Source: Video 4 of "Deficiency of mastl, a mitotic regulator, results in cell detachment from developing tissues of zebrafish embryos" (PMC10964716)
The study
The authors study zebrafish embryos homozygous for mastl kt441b, a mutation in a kinase that regulates mitosis, and compare them with siblings, focusing on the chordo-neural hinge (CNH), the tailbud source of axial tissues.

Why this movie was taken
To follow individual CNH cells live, most likely in a mastl kt441b homozygote. Green is Kaede driven by the foxa2 promoter, marking CNH/axial cells; magenta is Histone H2A-mCherry, labelling chromosomes in a sparse subset of cells after mRNA injection. Confocal z-stacks (40x water immersion) were taken every 3-4 min for 3-4 h from about the 6- to 8-somite stage. Three panels appear to be orthogonal views of one volume; white crosshairs appear to mark the followed position. The inset is an embryo outline with an orange box, apparently the imaged region. No clock or scale bar is seen in the supplied frames.

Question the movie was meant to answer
How do the chromosomes of the followed cell and its daughters, if any, behave over time, and where are these cells relative to the green tissue?

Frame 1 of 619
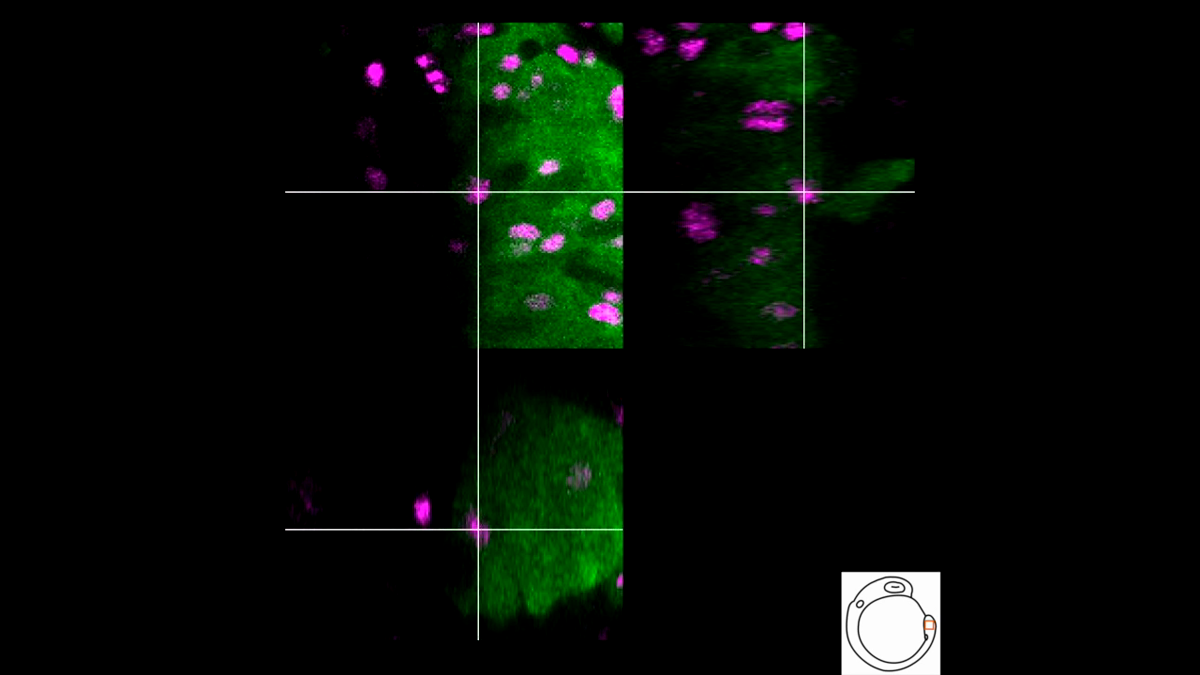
The zebrafish tailbud is extending the body axis here, and its chordo-neural hinge (CNH) supplies progenitors for midline tissues such as notochord and floor plate. In the CNH, foxa2-driven Kaede fills a broad, continuous domain, so these cells have, or recently had, an active foxa2 promoter. H2A-mCherry is built into chromatin and marks scattered nuclei, both inside that domain and in Kaede-poor neighbours.

Normally, a dividing cell condenses its chromosomes, aligns them and separates the sisters. Mastl (Greatwall) supports this by phosphorylating Ensa/Arpp19, which then inhibits PP2A-B55, the phosphatase that would strip Cdk1 phosphorylations too early. Without enough Mastl, work in other cells predicts faulty condensation, missegregation or failed division. This movie, probably of a mastl homozygote, asks whether one cell gets through mitosis and where its descendants go.

The followed cell sits at the margin of the Kaede domain, and all three views place its chromatin there, so its own foxa2 status is uncertain. Its chromatin forms one mass with an uneven, notched outline, less smooth than the oval, probably interphase nuclei deeper in the domain. It could be entering mitosis, but weak label could also look ragged; no separated sister sets are visible yet.

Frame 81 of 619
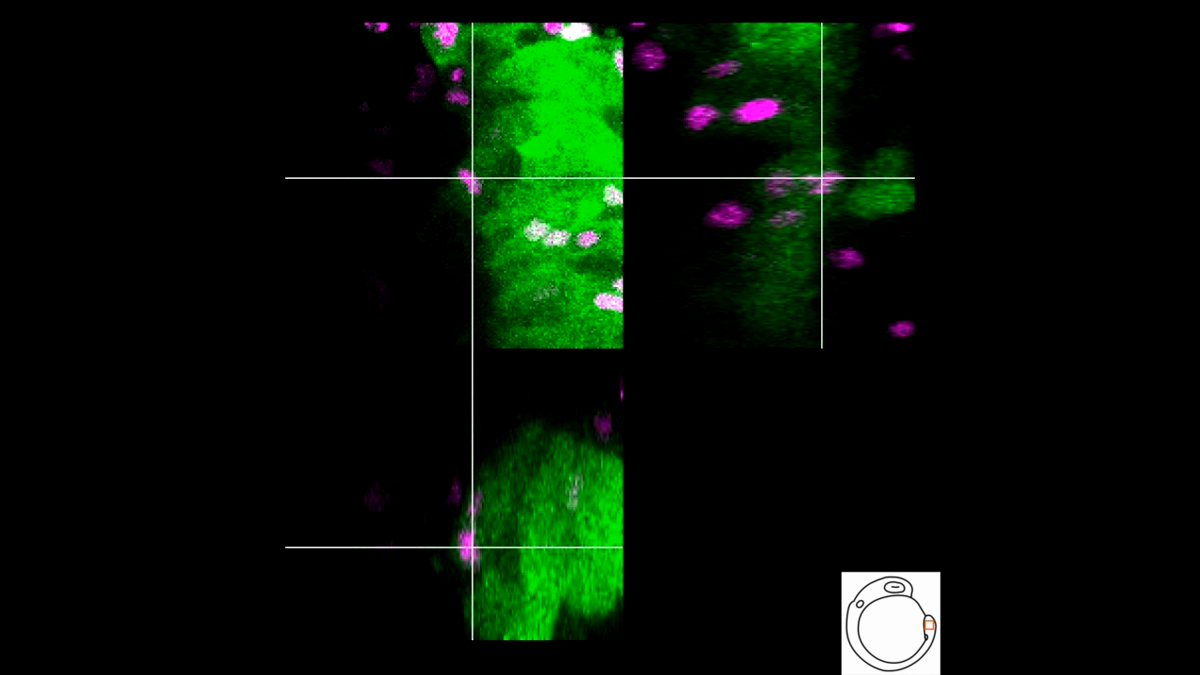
The followed cell has not divided. Its chromatin stays a single mass at the edge of the Kaede domain, first filling out into a rounder, speckled, diffuse nucleus, then becoming smaller, brighter and elongated along the tissue border. The rounded stage fits interphase and weakens my earlier suggestion that the ragged outline meant mitotic entry. The later compaction could be the start of chromosome condensation, but a nucleus squeezed or turned at the border would look similar, and I see neither a metaphase plate nor separated sister sets. The nucleus now beside it was already nearby and drew closer, so it is probably a neighbour, not a daughter.

A faint Kaede halo surrounds the followed nucleus at times, so this cell may have weak foxa2 history. Kaede brightens across the CNH domain in two abrupt jumps, each within one imaging step and with flat levels between them. A change of detection or display explains that better than a stable protein accumulating, so it is not evidence of rising foxa2 activity. Other nuclei come and go as the viewed planes follow the cell, so their appearance alone does not show divisions.

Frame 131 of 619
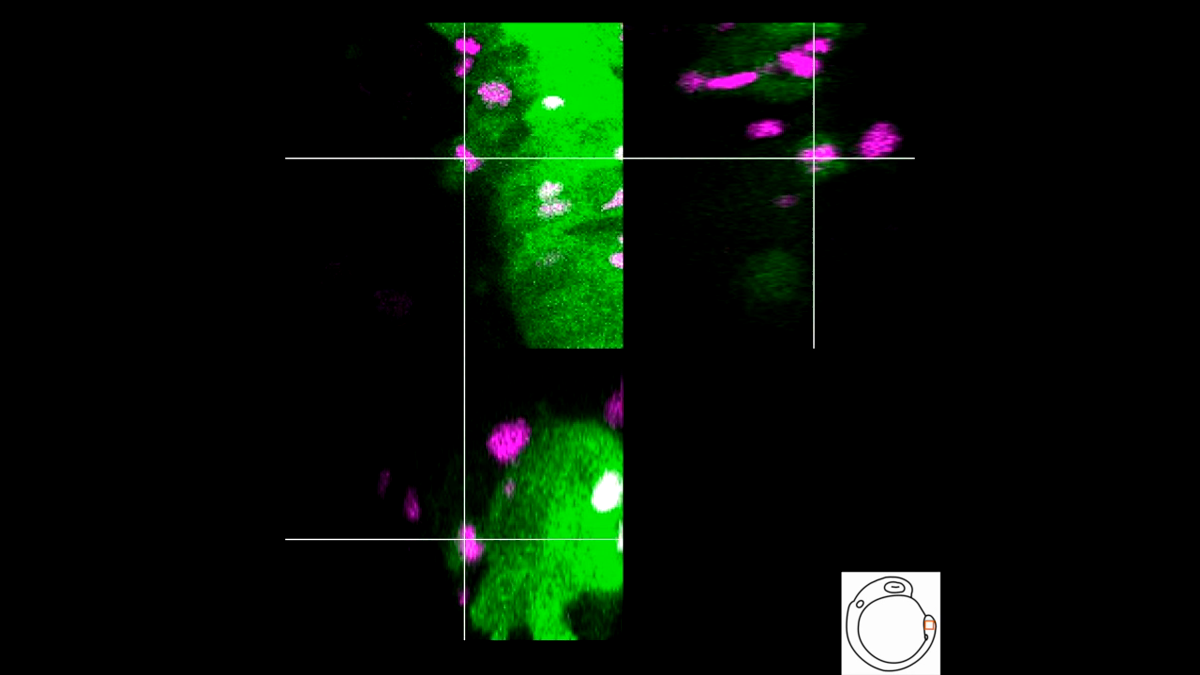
The followed cell still has not visibly divided: its H2A-mCherry chromatin remains one mass, rounding up midway and then becoming oblong and slightly lobed. That reversal weakens my reading of the earlier compaction as steady mitotic entry; a nucleus deforming or rotating as tissue shifts explains it equally well. Stalled condensation cannot be excluded, but the mass shows no clear metaphase plate or separated sisters.

The cell's position has changed more. It began against the Kaede-rich domain, and now a Kaede-poor gap separates it from the brightest tissue in the main view, while a dim Kaede patch clings to its outer side. This strengthens the case for weak foxa2 history, though the patch could be a neighbour's cytoplasm. Tissue rearrangement or the cell's own movement could have opened the gap, as could a change of optical plane.

In one side view, a chromatin strand briefly links two neighbouring masses. Such a bridge would fit faulty segregation, but overlapping nuclei blurred along the imaging axis could mimic it.

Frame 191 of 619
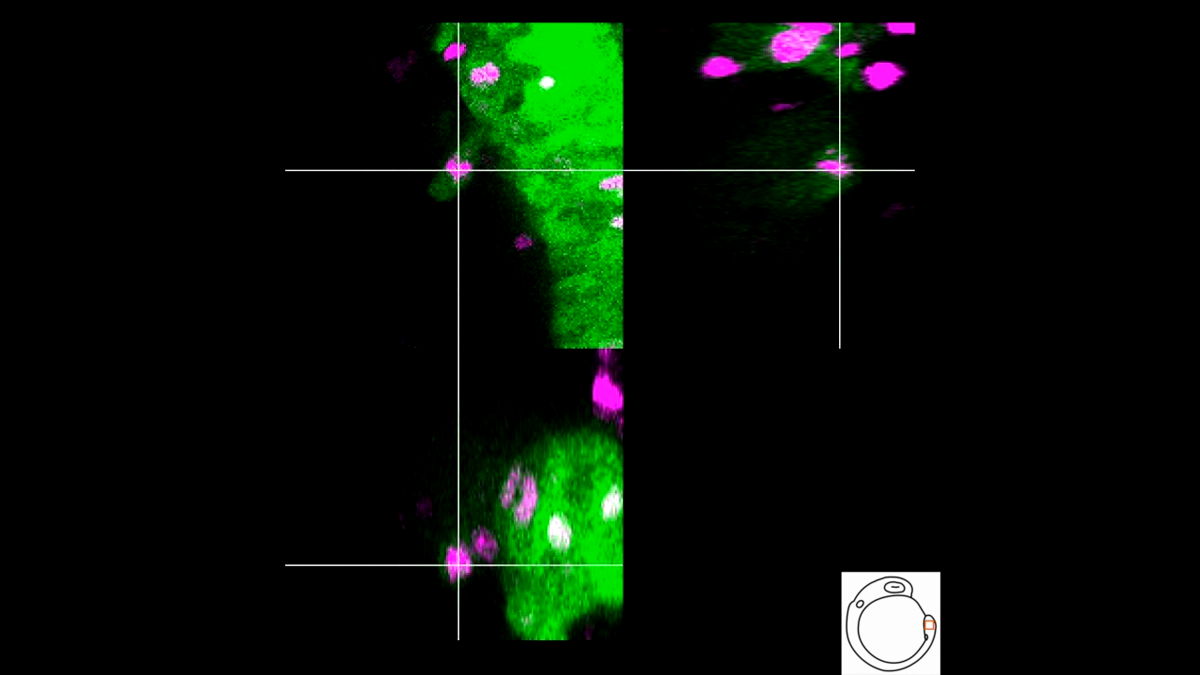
The followed cell stays outside the dense CNH domain as the Kaede-poor gap beside it widens, and it slips back along the flank by more than one nuclear width while the axial nuclei barely move. Tissue shear or migration could do this; in normal zebrafish tails, neighbouring midline and neural tissues shear past one another as the axis extends [PMC12309693]. A compact, lobe-like Kaede patch travels with its nucleus throughout, and faint signal links it back to the domain. This makes the patch more likely to be its own cytoplasm, and the cell a weakly labelled foxa2-lineage cell, though a closely attached neighbour remains possible.

Its chromatin shifts from oblong to compact and bright. By the end it reads as a thick bar in one side view and a broad, rounded mass in the other, as a metaphase plate seen edge-on and face-on would; blur along the imaging axis makes this probable, not certain. A thin streak then appears parallel to the bar, about half a nuclear width away: possibly the first sister separation, or a misaligned chromosome. The smaller, dimmer mass that emerges beside the cell was not seen to split from it, so a neighbour entering the section is likelier than a daughter.

The earlier chromatin strand between other nuclei disappears, so it may have been overlap or a transient bridge.

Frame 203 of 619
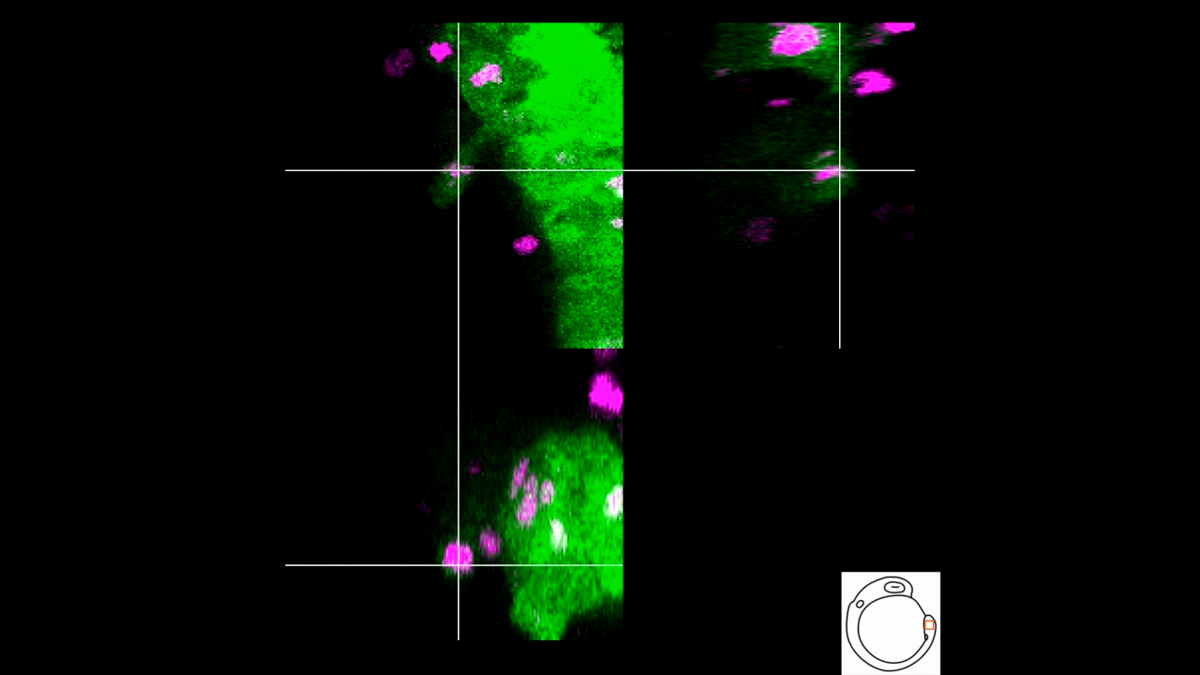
The followed cell now shows its most division-like chromatin so far: probably anaphase, but not proven. In one side view, the irregular mass and its nearby speck have resolved into two roughly parallel bars, with a gap between them, inside one faint Kaede-positive area. In another, the main mass is round, as expected for a chromosome plate seen face-on. The change seems to occur in one imaging step, a few minutes, fast enough for sister separation. The earlier speck may therefore have been part of the second bar rather than a fragment. The bars are unequal, which could reflect uneven segregation or how the section cuts them. A lobed nucleus blurred along the imaging axis also remains possible.

The chromatin's dimming in the main view does not indicate loss, because that plane now grazes the nucleus's edge. The dimmer companion predates this configuration and moves slightly farther away, so it is not a daughter of this split. Inside the CNH domain, the paired bands now appear as several pieces, leaving their origin unclear.

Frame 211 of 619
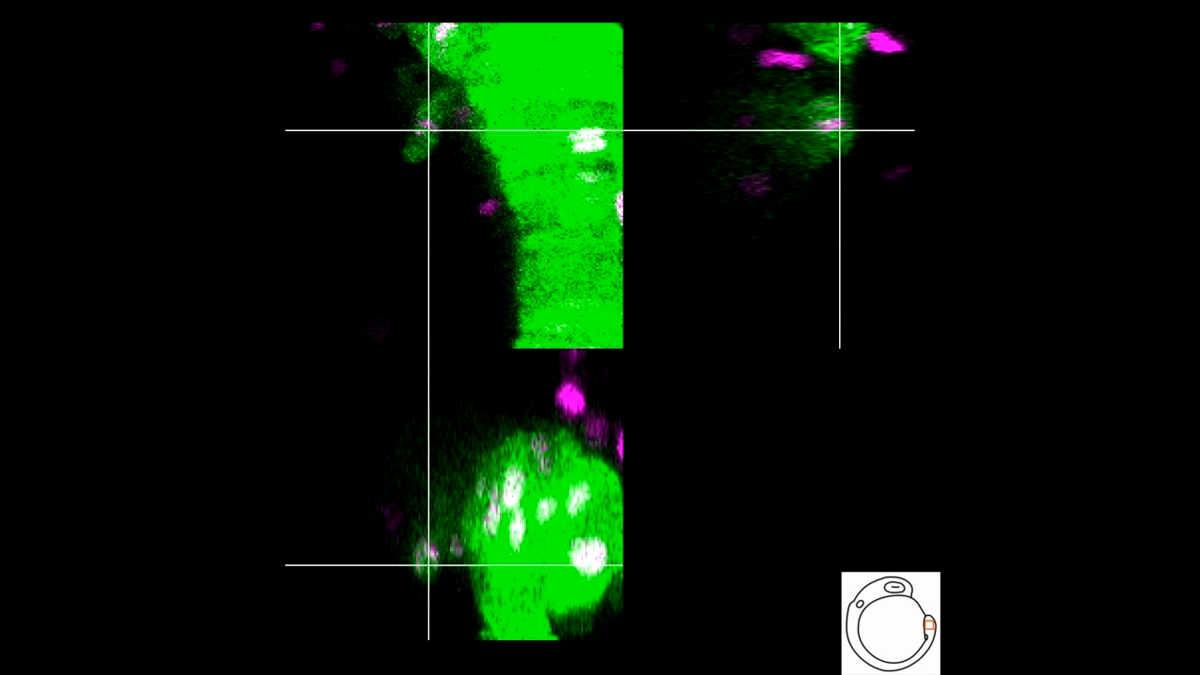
The followed cell is probably still separating its chromatin. In the side view a faint bar persists beside the brighter one, along the same axis and at about the same distance as a few minutes earlier, nearly one nuclear width, inside a Kaede envelope bright enough to mask it. In the main view the chromatin appears as two unequal, dim pieces; a section grazing irregular anaphase or telophase chromatin would look like this, although fragmentation could too. I cannot yet identify two daughter nuclei.

Inside the CNH domain, another chromatin figure forms two short parallel bars in the main view and a broad disc in the orthogonal view. Sister plates early in anaphase would look this way, but so would two flattened axial nuclei lying side by side, and a third, fainter flat bar already lies parallel to them. The imaged field is shifted at this step, bringing them away from its edge, so their earlier history is not visible and I would not call this a division.

Kaede brightens too abruptly and broadly for accumulation alone, so detection or display probably contributes, making the followed cell's clearer Kaede weak evidence for foxa2 activation.

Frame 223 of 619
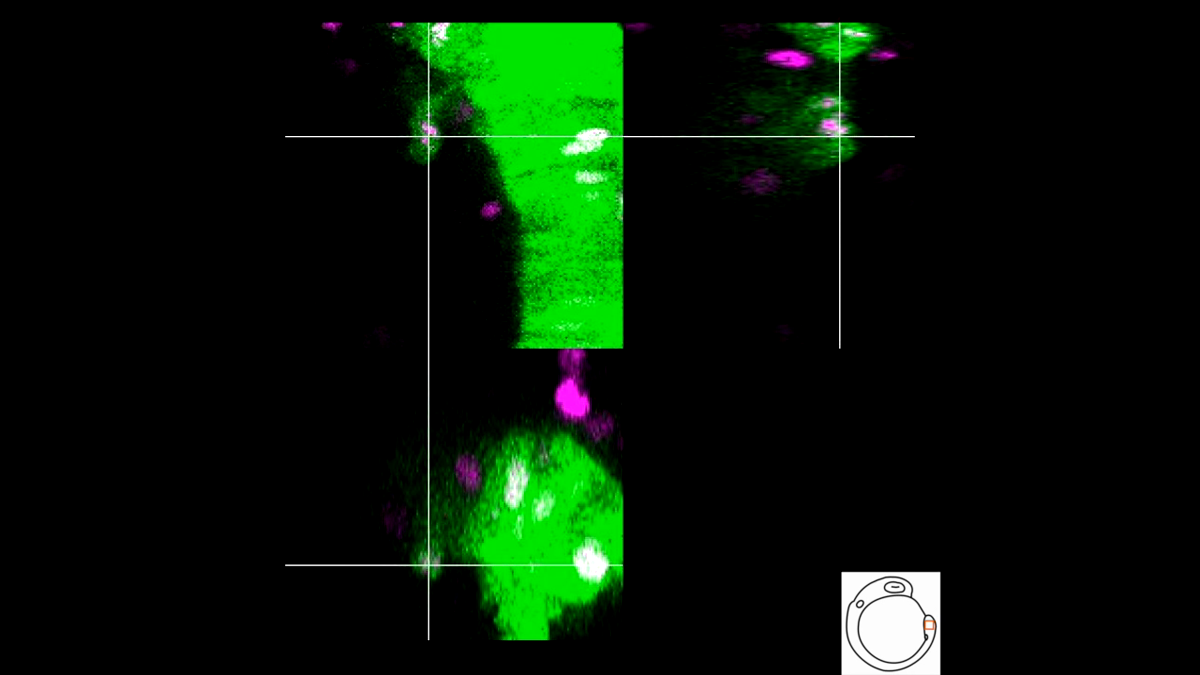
The followed cell keeps its chromatin in two unequal bodies that lie along the same axis as the first pair of bars and only slightly farther apart, about one nuclear width. Both sit inside a faint Kaede envelope that is drawn out along that axis, with two or more small clumps in the main view. That is what a slowly progressing anaphase or telophase would give, with the early separation fast and this step slow. Uneven segregation would explain the unequal bodies and clumps; oblique sectioning and chromatin fragmentation, including early cell death, remain possible. No cleavage furrow or pair of reforming nuclei is visible, so division remains unproven.

Inside the CNH domain, the two parallel chromatin bars have tilted and slid past one another, and now touch, without moving apart in a step of a few minutes. Normal anaphase sisters would usually separate clearly in that time, so two flattened neighbouring nuclei being jostled fit better; a stalled or bridged separation is the less likely alternative. The flatter chromatin bar nearby was already present, so it is not a newly separated sister.

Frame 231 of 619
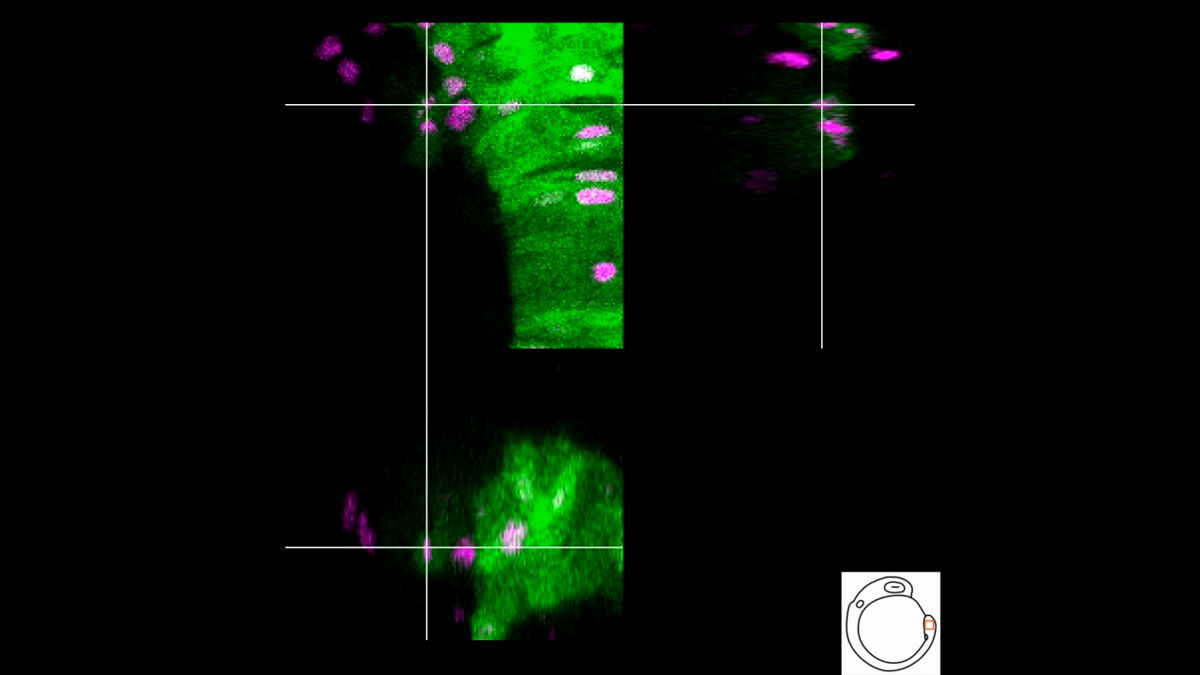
The followed cell's chromatin is in two unequal bodies, but this interval probably reveals a known arrangement rather than new movement. In the side view, those bodies and the surrounding nuclei keep almost the same positions, while the crosshairs shift onto the smaller body and the main view moves to another depth. That body is a thin rod lying apart from the larger, smeared one, with small specks between or beside them and faint Kaede around them. Uneven segregation with lagging chromatin fits, but so does nuclear fragmentation in a dying cell; I see no cleavage furrow or reforming round nuclei.

Kaede's abrupt dimming is almost certainly a display change, and it exposes axial cells elongated across the tissue, many with flattened, parallel nuclei. Such stacking, probably from the intercalation that lengthens the notochord elsewhere, means neighbouring nuclei can mimic anaphase plates. The parallel bars seen inside the domain now look like members of this stack, which makes them unlikely to be sister sets.

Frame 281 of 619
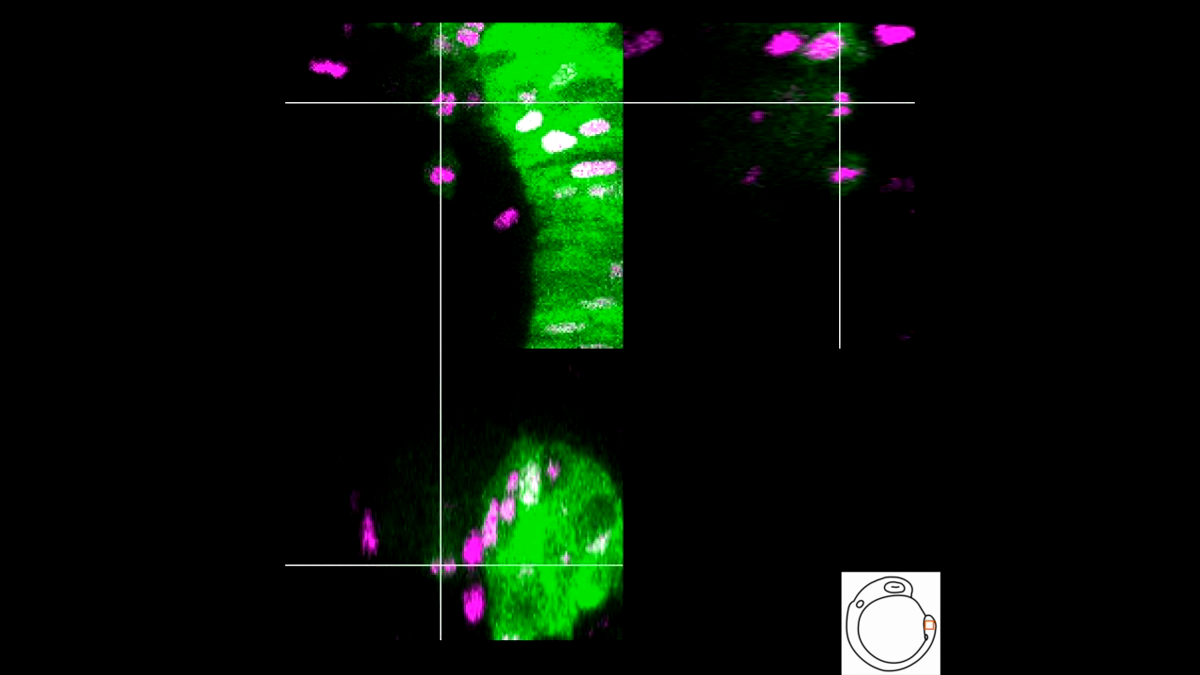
The followed cell divides into two over this interval, as far as its Kaede and chromatin can show. The faint Kaede envelope around the two chromatin bodies narrows between them and then parts, leaving each body in its own halo with a dark gap between. This is the cleavage step that was missing, and it fits cytokinesis far better than chromatin fragmenting inside one intact cell. Over the following imaging steps, the two cells move about three nuclear widths apart along the axis on which the first bars separated. That is farther than a spindle would typically place them, so they are probably also crawling or being carried apart by tissue movement. A thin Kaede-positive tether below detection could remain.

Neither chromatin body settles into a smooth interphase nucleus. The one at the crosshairs, in the smaller cell, goes from scattered clumps to a rounded but uneven cluster, and shows as two pieces in both side views; the other changes from ragged to compact. Missegregated chromosomes forming a lobed or multi-part nucleus would fit Mastl loss, but early cell death would look similar. H2A-mCherry brightens in many nuclei together, so brightness alone does not show condensation. Both cells lie outside the dense CNH domain, with only weak signs of foxa2 history.

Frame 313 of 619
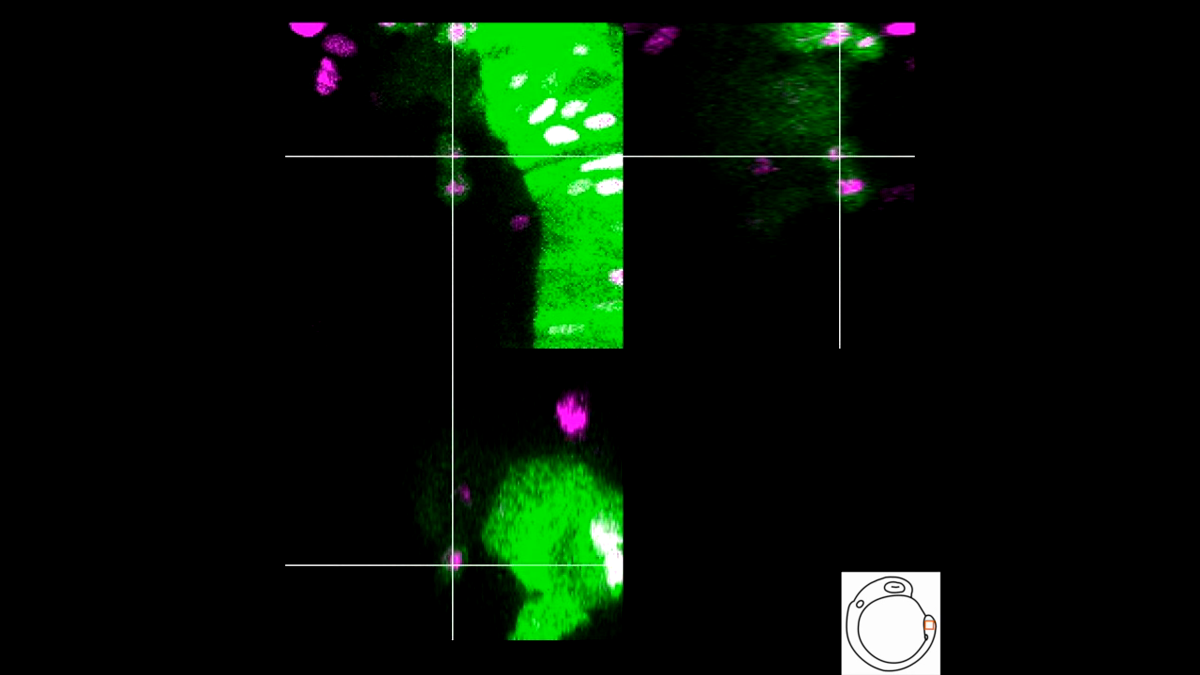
The two probable daughter cells are drawing back together, closing to about half their earlier separation over what looks like three imaging steps (roughly ten minutes), fastest at the end. The cell at the crosshairs covers most of the distance, sliding along the outside of the CNH domain while the nuclei inside it barely shift. That suggests crawling, or local flow of the looser tissue, rather than drift of the whole embryo. My earlier account of the cells being carried steadily apart therefore no longer holds.

As they approach, faint Kaede fills the gap that was dark between them. This could be a process sent out by one cell, two flattened margins touching, or a lingering cytoplasmic bridge; a bridge pulling them together would fit the incomplete cytokinesis seen in Mastl-null mouse cells [PMC5025047], but nothing here shows tension. Each chromatin body still sits in its own halo, so regression into one cell is not seen.

The moving cell's chromatin goes from two pieces to a joined pair, then one small, compact body. The pieces could have coalesced into one nucleus, or rotation could hide one behind the other. The partner's chromatin remains larger in the side view. Unequal segregation would explain this, as would shrinkage of a dying nucleus; neither body shows a smooth, expanded interphase shape.

